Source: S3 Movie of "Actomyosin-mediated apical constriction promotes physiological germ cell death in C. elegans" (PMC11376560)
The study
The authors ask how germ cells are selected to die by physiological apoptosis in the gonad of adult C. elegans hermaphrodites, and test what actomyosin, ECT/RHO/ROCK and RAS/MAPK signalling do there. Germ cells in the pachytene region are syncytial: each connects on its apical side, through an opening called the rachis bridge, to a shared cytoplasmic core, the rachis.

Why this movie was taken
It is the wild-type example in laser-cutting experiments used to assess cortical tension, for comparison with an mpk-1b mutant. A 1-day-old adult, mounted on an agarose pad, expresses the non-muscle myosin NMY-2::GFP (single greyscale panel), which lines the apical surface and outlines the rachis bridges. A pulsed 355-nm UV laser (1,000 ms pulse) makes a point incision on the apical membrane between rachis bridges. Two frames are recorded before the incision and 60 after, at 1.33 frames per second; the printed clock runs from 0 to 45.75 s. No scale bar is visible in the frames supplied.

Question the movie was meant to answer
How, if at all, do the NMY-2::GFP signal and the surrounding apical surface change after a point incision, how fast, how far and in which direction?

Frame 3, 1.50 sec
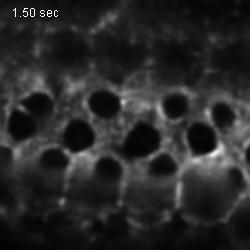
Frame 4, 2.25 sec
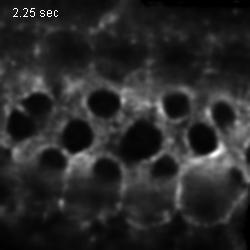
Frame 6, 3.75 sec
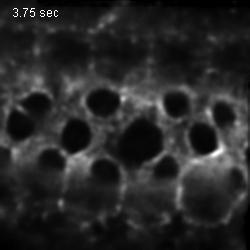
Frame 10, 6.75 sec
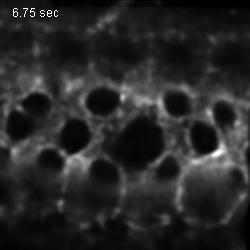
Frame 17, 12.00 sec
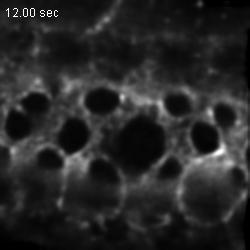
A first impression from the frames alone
The wound opens as an expanded bridge centred near the original bridge, not around the cut. Frames show: the bridge rim on the cut side is lost at frame 3. The gap then changes from a teardrop pointing at the cut into a round hole whose centre stays close to the original bridge, displaced slightly toward the base. The cut-side patch never becomes fully empty and keeps a dim NMY-2 fringe. The uncut rim opposite also retracts. Inference: much of the stored tension may run around the bridge as a contractile hoop, so breaking it at one point lets the whole opening dilate. The in-plane meshwork at the incision may then carry less tension than the rim. If so, cuts that do and do not break a rim measure different quantities, which matters for the wild-type versus mpk-1b comparison. Alternative: an already open hole concentrates stress and would dilate in any uniformly tense sheet.

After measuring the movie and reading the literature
Laser cut and nearby bridge open together
In the one normal worm filmed, a laser cut beside a cell's opening broke into it at once, and the two widened as a single hole centred about midway between them, which gives no support for extra tension stored around the opening.

What cannot be tested comes first. Whether the rim of a rachis bridge carries extra tension needs rim cuts compared with between-bridge cuts in several animals. Only one wild-type incision movie exists here, so every wild-type statement is 1 of 1.

What is seen is clear. The apical surface of the worm germline is a myosin-rich sheet with one opening, the rachis bridge, per germ cell. In the first frame after the pulse the strip between cut and bridge is gone and a teardrop gap reaches the cut. The gap grows 5.5-fold and rounds up. The uncut far rim retracts by about 0.8 um, and a dim fringe stays on the left.

The claim about centring fails once the cut is located. The authors mark it in Fig 6E, 19.5 px from the bridge centre. The gap centre moves 45% of the way toward it and ends 9 px from the bridge and 11 px from the cut. The marked point is as dark as a bridge interior from frame 3 on.

The mechanism is inferred. In a linear elastic sheet with the observed holes, the share of release from the old rim was below the equal-tension value in 36 of 36 fits of this movie. Rim-weighted models predict a gap that stays near the bridge, 1.0-5.9 px; the observed 8.7 px lies between most equal-tension predictions and the cut-only ones.

Several results went against a simple reading. Rim release does contribute; rim-only beat cut-only in 9 of 36 fits; 4 of 36 intervals include equal tension; simulated recovery is noisy; and the motion-origin fit I first relied on proved biased, so I withdraw it. The data therefore allow a rim that balances the sheet, and give no support for a dominant hoop.

The nearest work, PMC6224597, cut both between and at bridges and read uniform in-plane tension. What is left here is a single-animal caution. The paper describes cuts between bridges, yet this one entered a bridge, and in the one mpk-1b movie the cut joined cells too. Recoil might partly report the size of the joined hole. How often this occurs among the 21 wild-type and 18 mutant animals scored is unknown, and the raw recordings could answer it.

Verdict: observation partly right, hoop interpretation not supported, low interest beyond a methods caveat.

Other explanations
(A) Extra hoop tension in the rim dominates (first reader): about 8%. For: far rim retracts; rim-only beats cut-only in 9 of 36 fits; noise is large. Against: share below 0.5 in 36 of 36 fits; rim-weighted models put the final centroid at 1.0-5.9 px and the far edge at -22 to -27, observed 8.7 and -18.8. (B) Rim tension just balances sheet tension: part of the best explanation; equal release fits within 0.09 R2 of the free fit and with the widest cut gives 7.6 px, close to 8.7. Not separable from weaker rim tension. (C) Only cut-face tension, no rim role: about 10%. Against: overshoots the centroid shift and under-retracts the far rim. (D) Apparent gap from focus or bleaching: about 3%. Against: neighbours move away, little drift, movie mean only 42 to 39. (E) Separate cut with rim intact: excluded in this animal by rim loss at frame 3. (F) Pressure or flow through the bridge, out-of-plane curvature, or laser damage wider than the mark: remaining share, untested. The fringe could be cortex, a side wall or out-of-focus surface: cannot tell.

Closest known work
Nearest: PMC6224597 (passages read). Point ablation between C. elegans rachis bridges gave uniform radial opening, read as uniform in-plane tension; point ablation at rachis bridges was done separately, distal displaced more than proximal. Same: same surface, both kinds of cut, tension read from recoil. Different: another marker (ANI-2), and in the passages read no matched comparison of the two cuts, no gap centring, no cut running into a bridge; its supplementary figures were not seen. Left as new: only the single-animal description that a nominal between-bridge cut joined a bridge, with the joined hole's centre measured. PMC10112912 (passages read): faster recoil after line cuts in cap-1 RNAi; no centring. PMC8548275 (passages read): hydraulic model with cortical tension; no UV cutting found. PMC5490010 (search abstract only): edge line tension of transcellular tunnels tested by laser ablation in endothelium.

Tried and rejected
Gap thresholds 28-40 leak into neighbouring dark areas in later frames, so 22 was used. A displacement script gave no output; a first sheet model crashed; the a check 'no rim' variant allowed negative amplitudes and normalised to a near-zero point, so it was replaced by a check, checked against a circular hole (20.4 and 11.7 v 20.8 and 13.0 expected). My first report used the motion-origin fit (11 of 12) as evidence; the simulated check placed a cut-only origin at x 136-159 although the cut is at 127, so it is withdrawn. The cut-only model with narrow cut and softest void gave absurd shapes (shift -275 px) and was left out. In S4, dark-region segmentation found only two nearby bridges, so the count of three fused cells is by eye. A nonlinear or three-dimensional model was not run.

